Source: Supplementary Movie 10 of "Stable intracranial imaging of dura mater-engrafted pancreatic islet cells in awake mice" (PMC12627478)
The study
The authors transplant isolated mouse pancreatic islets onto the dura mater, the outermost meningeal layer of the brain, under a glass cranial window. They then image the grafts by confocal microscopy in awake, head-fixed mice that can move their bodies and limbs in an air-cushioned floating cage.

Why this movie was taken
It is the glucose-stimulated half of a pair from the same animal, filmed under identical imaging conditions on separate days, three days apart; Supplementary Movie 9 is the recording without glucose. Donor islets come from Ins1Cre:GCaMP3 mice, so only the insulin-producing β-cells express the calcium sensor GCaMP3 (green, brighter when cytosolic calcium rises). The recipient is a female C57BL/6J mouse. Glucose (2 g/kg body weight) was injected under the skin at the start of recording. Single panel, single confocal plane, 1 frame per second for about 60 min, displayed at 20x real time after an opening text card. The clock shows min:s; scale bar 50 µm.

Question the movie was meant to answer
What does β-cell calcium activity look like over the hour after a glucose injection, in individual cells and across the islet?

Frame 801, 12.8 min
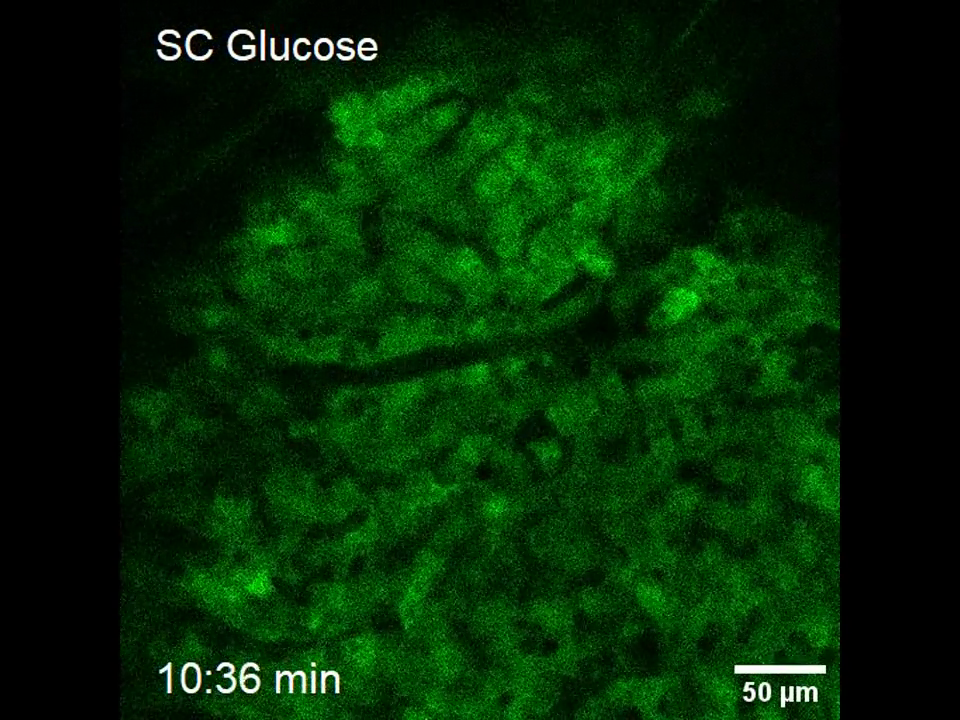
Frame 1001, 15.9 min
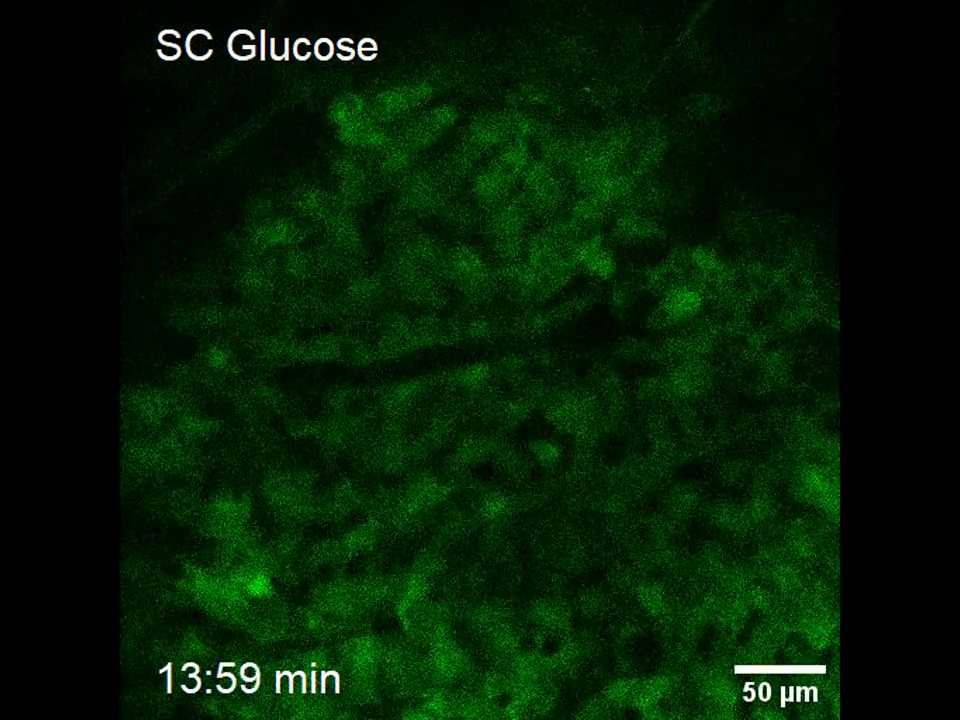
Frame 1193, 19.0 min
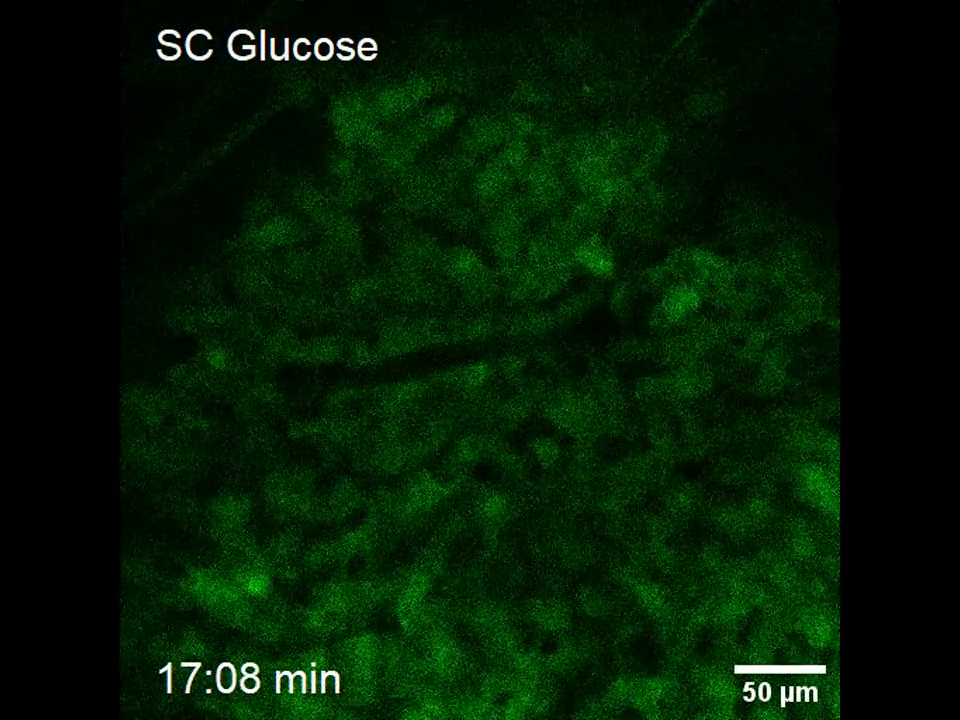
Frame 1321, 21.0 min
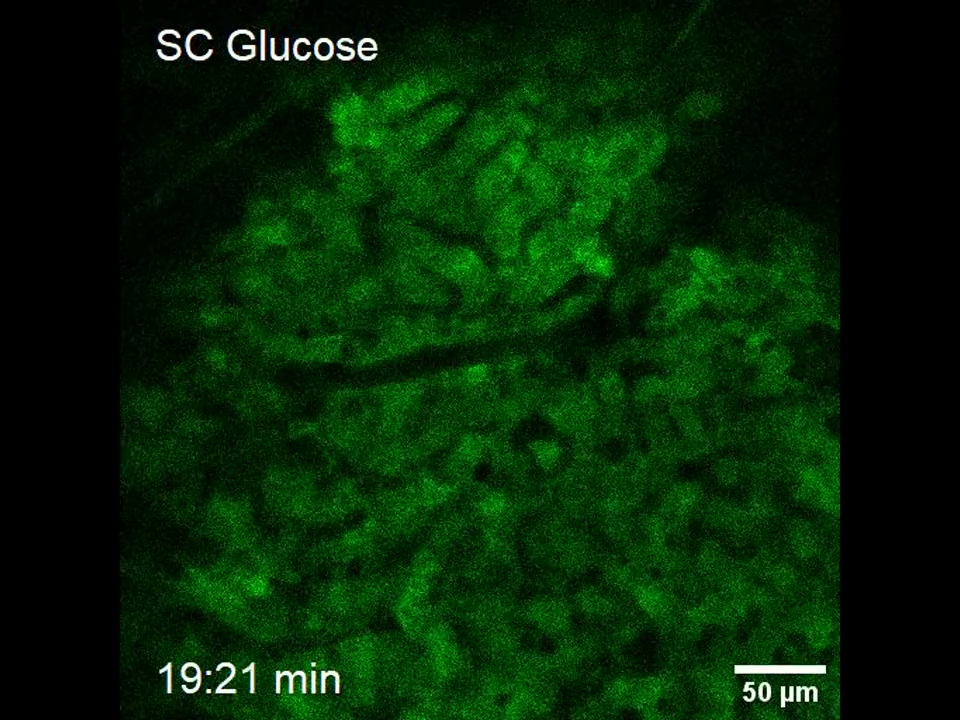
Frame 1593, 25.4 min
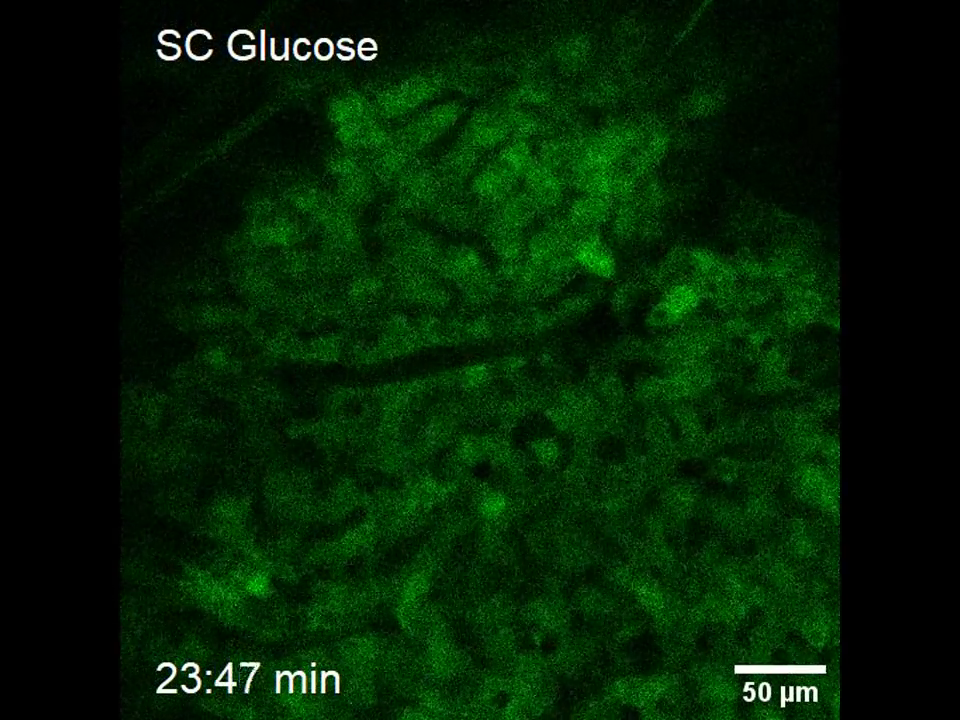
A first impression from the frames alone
One β-cell patch stays active across failed starts, as if it holds the signal until the network re-fires. Seen: in four doublets (8:44 to 9:10, 31:13 to 32:04, 40:56 to 41:10, 49:48 to 50:37) the main margin fires, drops back and re-fires, while this patch stays bright across the gap. At 46:32-46:39 it dipped and returned with the local margin burst, and at 56:48 it led by about 5 s. Inference: weak coupling alone explains why the patch stays up. Its presence before each re-ignition also makes it a candidate source of the second attempt. The alternative is that network and patch recover independently and the patch only has longer bursts. Electrical bistability and connexin 36 coupling are established in β-cells, but neither was measured here.

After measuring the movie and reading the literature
Edge lobe stays active between stuttering islet bursts
In one grafted mouse islet, an edge lobe of insulin-making cells stayed switched on through all six dark intervals of failed burst starts, and tissue near it often re-fired first, but whether the lobe caused the restart could not be tested.

First, what cannot be shown. Nothing here silences the lobe, measures voltage or coupling, or looks beyond one plane. And the natural experiment is missing: every gap in which the lobe was on at mid-gap followed a short first burst, 4 of 4 at 7-35 s, while all other listed gaps followed bursts of 77-126 s. Quick recovery after a short burst, with the lobe as bystander, therefore cannot be separated from rescue by the lobe.

What is seen is clear. Most bursts light nearly the whole field for about 1.5 minutes, then it rests 70-98 seconds. Some starts stutter: tissue lights, goes dark, and lights again within about half a minute. In six of six such dark intervals a lobe at the top-right edge, larger than the reader's patch, stays at 0.70-0.95 of its range while the neighbouring margin falls to 0.03-0.27. In ordinary rests it is off: 9 of 162 deep-rest frames have it on, all within stuttered starts. Image shift does not explain this. In one further interruption, at 46:11, the lobe did not hold; it dipped and re-fired before the margin.

The lobe fires early as a habit. It precedes the margin in 13 of 13 ordinary bursts, by about 5 seconds, but precedes the bottom of the field in only 8 of 13. There are at least two start sites.

Is it the source of the second attempt? Evidence is mixed. Onset is later farther from the lobe in seven of seven re-fires, more steeply than in ordinary bursts, and the first tissue to light lies close to the lobe in five of seven. Against that, at 9:12 the first upper tissue is far from it; in three of seven the gradient points to the top edge beside the lobe; the lower field lights first in two of six; and most ordinary bursts show the same direction. Short bursts at centre and bottom are also followed by short silences. At 47:42 the reverse occurs: the lobe drops out while the islet stays active, then rejoins.

A semi-independent early edge domain fits best, at about 55%. Movie 9 could not test it; the small visible part did not hold there.

The paper plots mean traces and reports high synchrony, without this lobe. Shifting edge start sites are known (PMC11820133). What is left as new is a region holding through an aborted burst, in one islet. The full 1 Hz data, a z-stack and silencing of the lobe would decide its role.

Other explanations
1. Short first attempts recover fast by themselves and the lobe is a bystander (~30%). For: margin burst length against following silence r 0.85 (0.56 for bursts over 60 s), short bursts at centre and bottom give 21-42 s silences; full confounding; bottom restarts first in 2/6. Against: upper re-fires graded from the lobe side; the 46:11 gap was short (21 s) after a 77 s burst.

2. A source outside the frame or plane (~13%). For: lobe cut by the frame, 3/7 gradients point to the top edge beside it, bottom focus near the lower edge. Against: nothing decisive.

3. The lobe is a second islet abutting the first. Not excluded; it describes what the domain is and is compatible with all of the above. Ordinary lobe and margin switch-offs fall within about 6 s, suggesting coupling or shared input.

4. The patch just has longer bursts: largely rejected by those same switch-off times.

5. Motion, focus, bleaching or display artefact (<2%).

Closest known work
NEAREST: PMC11820133 (opened by passages). 3D imaging of isolated islets: waves begin and end at the periphery and the wave axis often rotates. Same: edge start sites, more than one. Left as new: a region staying on through an aborted burst.

PMC5743929 (opened by passages): confined excitable regions trigger waves whose reach depends on neighbours; cites Benninger 2014 and Westacott 2017 for wave-origin sub-regions. Same: local starts with limited spread. Different: fast waves, no hold and re-fire in the passages read.

PMC8289414 (opened by passages): Robo-deficient islets in vivo split into synchronous areas; controls are mostly one area. Different: a genetic defect.

Not opened: PMC9506623 (abstract), excitable, less-coupled first responders in first phase; PMC8118513 (abstract start), titled against small subpopulations driving oscillations.

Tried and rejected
Motion or focus: rejected.
Reader's refuter 1, lobe active in ordinary rests: 0 of 162 deep-rest frames outside stuttered starts.
Reader's refuter 2, distant second start: met for 2 of 6 re-fires at whole-field level, and at 9:12 also within the upper field.
Longer bursts only: rejected.
Shuffled timing: 0 of 492 shifts match, but the lobe is locked to the same cycle and gap type is confounded with burst length, so neither this nor the 5-versus-18 exact test supports cause.
Gradient test against other reference points: a point in or touching the lobe fits best in 4 of 7, a point 36 um outside it in 3 of 7.
Repeat in Movie 9: lobe not in view well enough.

